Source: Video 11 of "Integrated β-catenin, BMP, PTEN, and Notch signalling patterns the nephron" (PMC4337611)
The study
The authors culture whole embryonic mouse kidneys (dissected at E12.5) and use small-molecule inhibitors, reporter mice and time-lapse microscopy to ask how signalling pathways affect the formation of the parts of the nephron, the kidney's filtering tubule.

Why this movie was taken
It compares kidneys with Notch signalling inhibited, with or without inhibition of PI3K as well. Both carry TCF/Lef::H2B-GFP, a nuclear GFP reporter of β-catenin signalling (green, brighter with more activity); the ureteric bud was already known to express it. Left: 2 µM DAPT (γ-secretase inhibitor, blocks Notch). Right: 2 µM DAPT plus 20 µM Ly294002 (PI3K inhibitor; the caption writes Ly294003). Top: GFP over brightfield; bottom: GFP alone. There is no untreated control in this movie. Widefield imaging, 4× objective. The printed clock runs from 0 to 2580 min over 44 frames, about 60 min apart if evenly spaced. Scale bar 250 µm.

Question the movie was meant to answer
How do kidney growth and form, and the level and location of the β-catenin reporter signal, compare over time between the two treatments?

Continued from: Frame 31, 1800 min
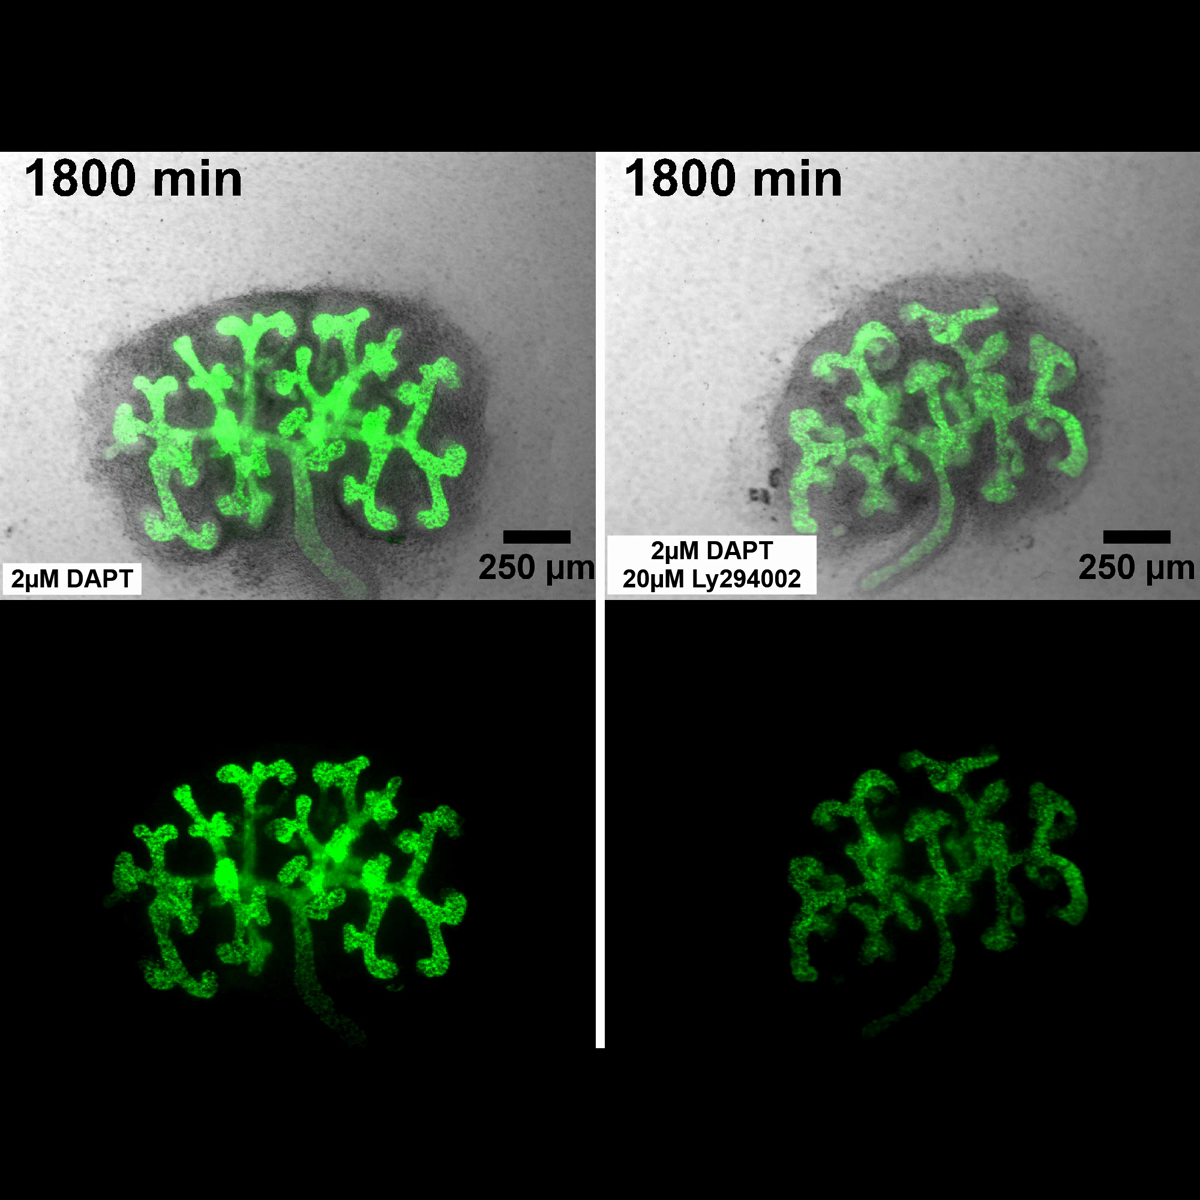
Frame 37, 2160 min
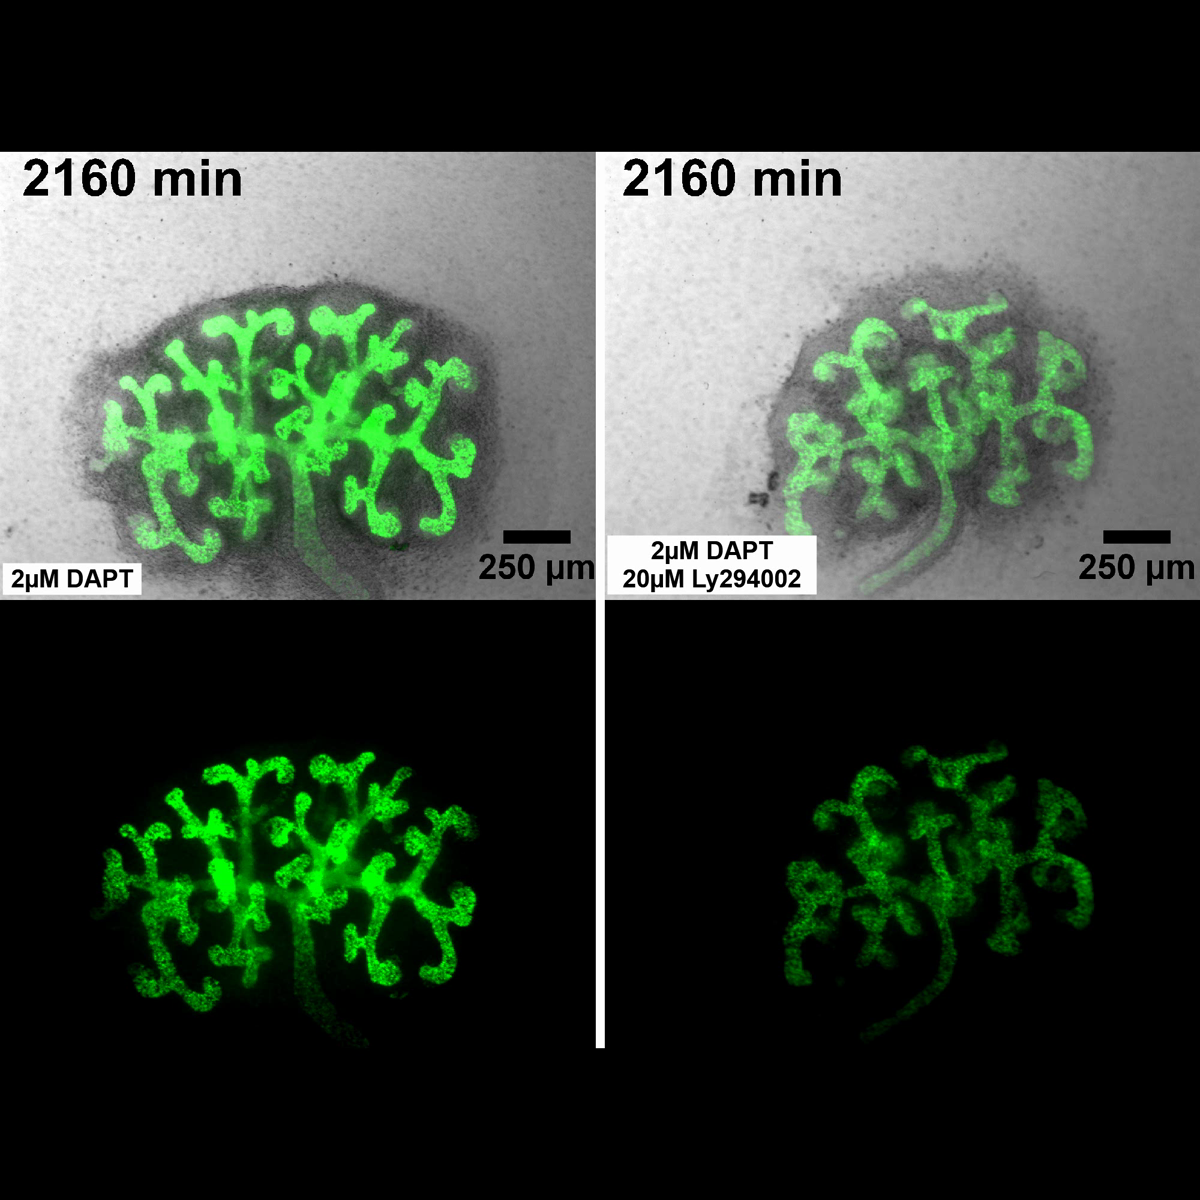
The DAPT-only bud is still making new lobes. The inner tip just beside the ureter turns a side bump into a distinct two-lobed side branch, and the tip across the ureter from it throws out a lateral arm. The outer tips lengthen and curl inward, and the tree widens by about 5%. With PI3K also inhibited, the tree widens by about 4% and mostly reshapes existing tips: one lower tip broadens into lobes, and at an outer tip the curled bud and a dimmer arc of reporter-positive tissue, probably nephron, almost close a ring. Branching is therefore reduced but not abolished.

β-catenin reporter activity fades slightly further throughout the doubly treated tree, to about 13% below its start, while the DAPT-only tree stays about 40% above its own, with its brightest parts at the display limit. Because the DAPT-only bud expands at least as much, dilution by growth alone is unlikely to explain the gap; lower reporter production or faster loss with both inhibitors probably contributes. Reduced β-catenin signalling and a general fall in protein synthesis both remain possible.

Weak nephron activity persists in both kidneys. With DAPT alone, the earlier profiles do not clearly brighten above the surrounding haze, and another dim loop shows beside an inner branch. With both inhibitors, the curved body under the longest outer branch keeps its weak signal, and a small reporter-positive ball sits within a curled tip.

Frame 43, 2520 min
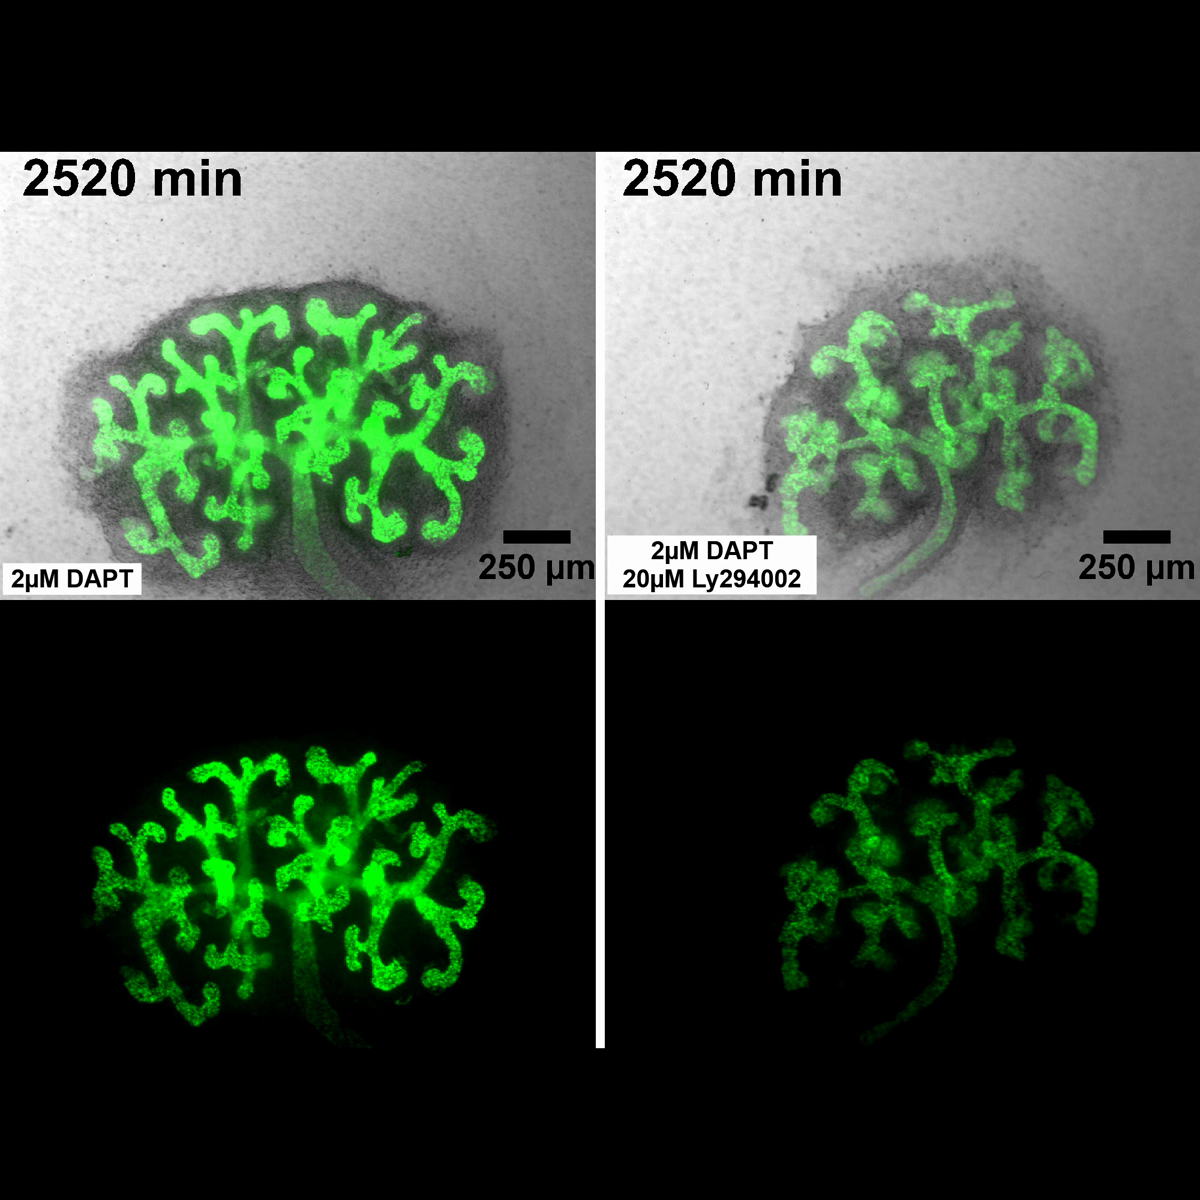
Nearly two days in, the DAPT-only bud is still elongating and branching. Its tree widens by about 6%, the outer tips on both flanks push further into the mesenchyme and hook inward, and the lowest outer tip extends downward between its two lobes. With PI3K also inhibited, the tree widens by only about 2–3%. The peripheral bar stretches slightly, but few new branches form. PI3K activity therefore seems to support sustained growth and branching without being strictly required for tip shape changes. Each treatment is represented by one explant, however, and Ly294002 is known to inhibit mTOR and other kinases too.

The DAPT-only bud keeps its high β-catenin reporter level. The doubly treated tree fades slightly, to about a sixth below its start. The persistent speckled nuclei and intact branches argue against wholesale loss of the bud epithelium, but not against a general fall in protein synthesis.

Against that fade, a blurred rounded profile beside an inner doubly treated branch brightens by about a third, and a blurred dome spreads beyond an inner tip. Both may be nephrons with rising β-catenin activity, or bud tissue stacked out of focus. The curved body under the longest outer branch and the ball within a curled tip remain weakly reporter-positive, as do the DAPT-only profiles, so no clearly identified nephron shows a strong response in either kidney.

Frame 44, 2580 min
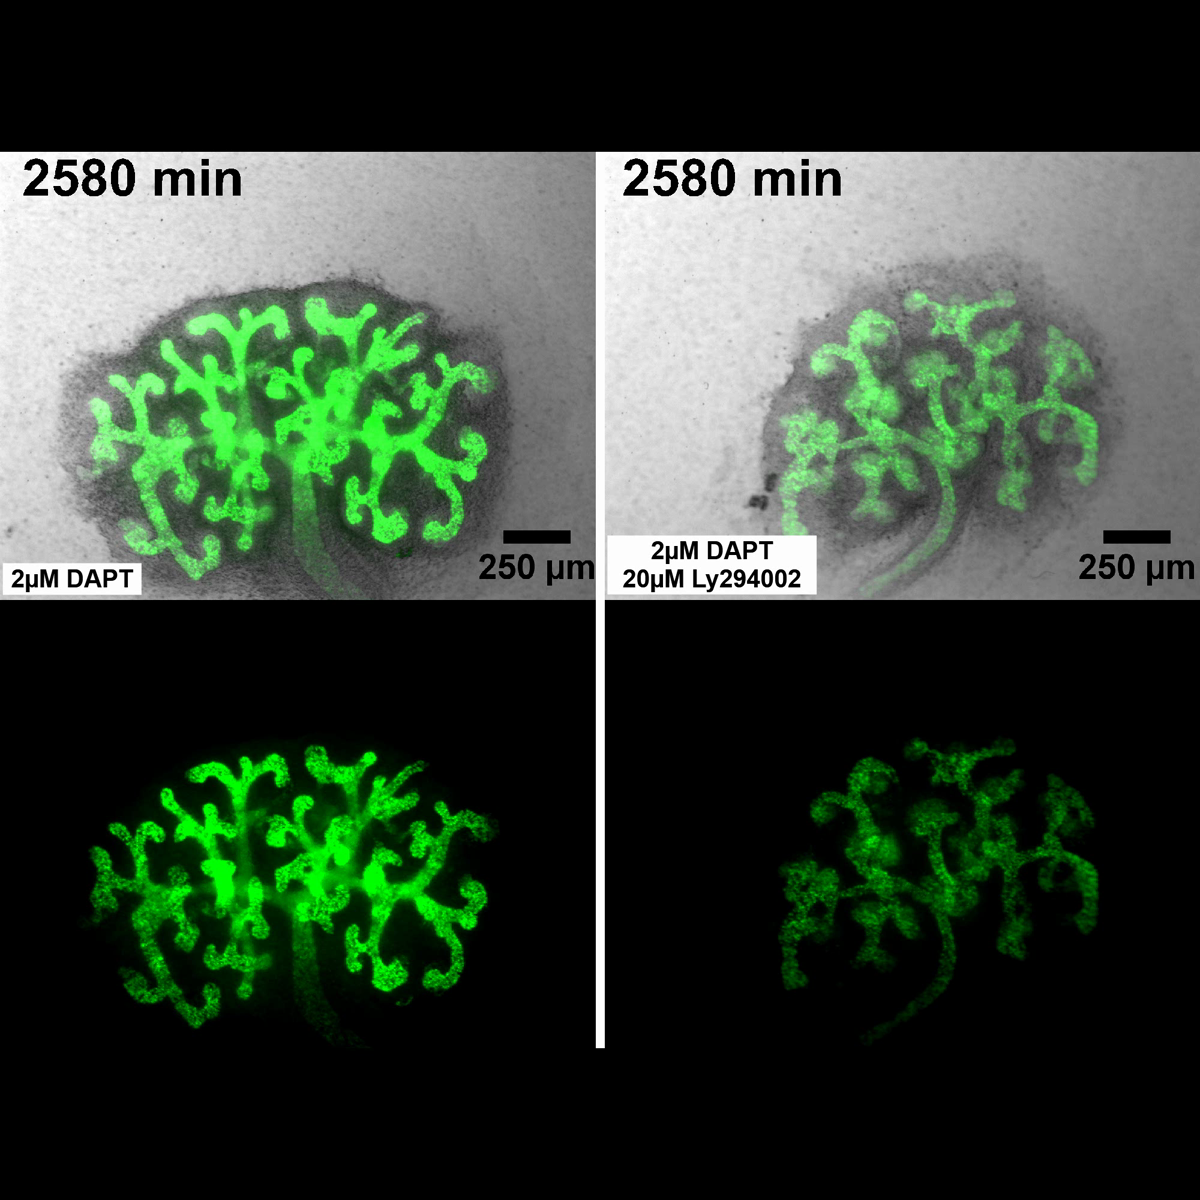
Neither kidney changes visibly in this last hour. The buds keep the same branches and curled tips, the tissue edges stay put, and the β-catenin reporter keeps its level and location in both. Any continuing growth is too slow to see over one hour, and stable H2B-GFP would hide a brief change in signalling.

Over 43 hours, both buds branched, but the doubly treated one expanded less and added few late lobes. The reporter gap came from both sides: the DAPT-only tree became about 40% brighter on average, while the doubly treated tree held its level for about 12 hours and then faded slowly, to about a sixth below its start. Probable nephrons in both kidneys carried only weak reporter. Lower β-catenin signalling after PI3K inhibition fits this, but Ly294002's action on mTOR and other kinases means that reduced protein synthesis could probably limit both growth and GFP. With one explant per treatment and no untreated control, the movie cannot settle the cause.

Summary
Each explanted kidney grows through exchange between the ureteric bud, which branches to form the collecting tree, and the mesenchyme, which supplies growth signals and is induced to form nephrons. At 0 min, β-catenin reporter activity fills both buds, and the mesenchyme is dark. Both buds branch and elongate over the first 720 min. The DAPT-only tree then keeps adding lobes and widens from about 0.8 to 1.5 mm by 2580 min. The doubly treated tree widens from about 0.8 to 1.2 mm, and after about 1440 min mostly reshapes existing tips.

The DAPT-only tree brightens steadily, by about a fifth at 720 min and 40% at 2160 min. The doubly treated tree holds its starting level to 720 min, then fades slowly, by about 8% at 1440 min and a sixth at 2580 min; its brightest parts fall by about a quarter. Rounded condensations, probably early nephrons, appear beside tips in both kidneys by 1080–1440 min and carry weak reporter. Peripheral cells spread outward in both, later in the doubly treated kidney.

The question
The movie answers this partly. Comparing 0 with 2580 min, the tree widens by about 85% with DAPT alone and 40–45% with both inhibitors, which retain branched form but gain few late lobes. Reporter activity stays mainly in the bud in both. The gap comes from a rise with DAPT alone and a smaller fall with both inhibitors, clearest at 1440, 2160 and 2580 min.

Nephron activity is weak in both: curved profiles from 720 min with DAPT alone, and a resolved body from 1800 min with both inhibitors. Lower β-catenin signalling with the PI3K inhibitor fits, but so do lower protein synthesis and off-target Ly294002 effects. In a companion movie from the study (Video 10), an untreated tree roughly doubles in width at near-constant brightness, and one given Ly294002 alone widens about 1.6-fold and fades by about a quarter. Less growth and fading therefore accompany Ly294002 without DAPT too. One explant per treatment leaves cause and Notch's contribution open.

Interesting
1. The DAPT-only bud brightens by about 40%, whereas the untreated bud in the companion movie does not. Notch inhibition might raise β-catenin signalling in the bud, or this explant may flatten, overlap or vary. The rise is clear, its cause uncertain. Replicate kidneys with and without DAPT, imaged in confocal sections with a constitutive nuclear reporter, would help.

2. The DAPT-only ureter widens about one and a half times, mostly after 1440 min, without sharing the tree's brightening. Ureter cells may hold β-catenin signalling low as they differentiate, or the tube may simply dilate or flatten. The untreated ureter in the companion movie also broadens, so this is probably not a drug effect. Urothelial markers and sections would test it.

3. In the doubly treated kidney, a cleft, probably comma- or S-shaped body under an outer branch has reporter brightest at its bud end, and a blurred profile beside an inner branch brightens while the tree fades. I am fairly confident that the first is a nephron, much less so of the second. Nephrons may retain distal β-catenin activity despite both inhibitors. Confocal imaging with bud and segment markers would distinguish nephron from out-of-focus bud.

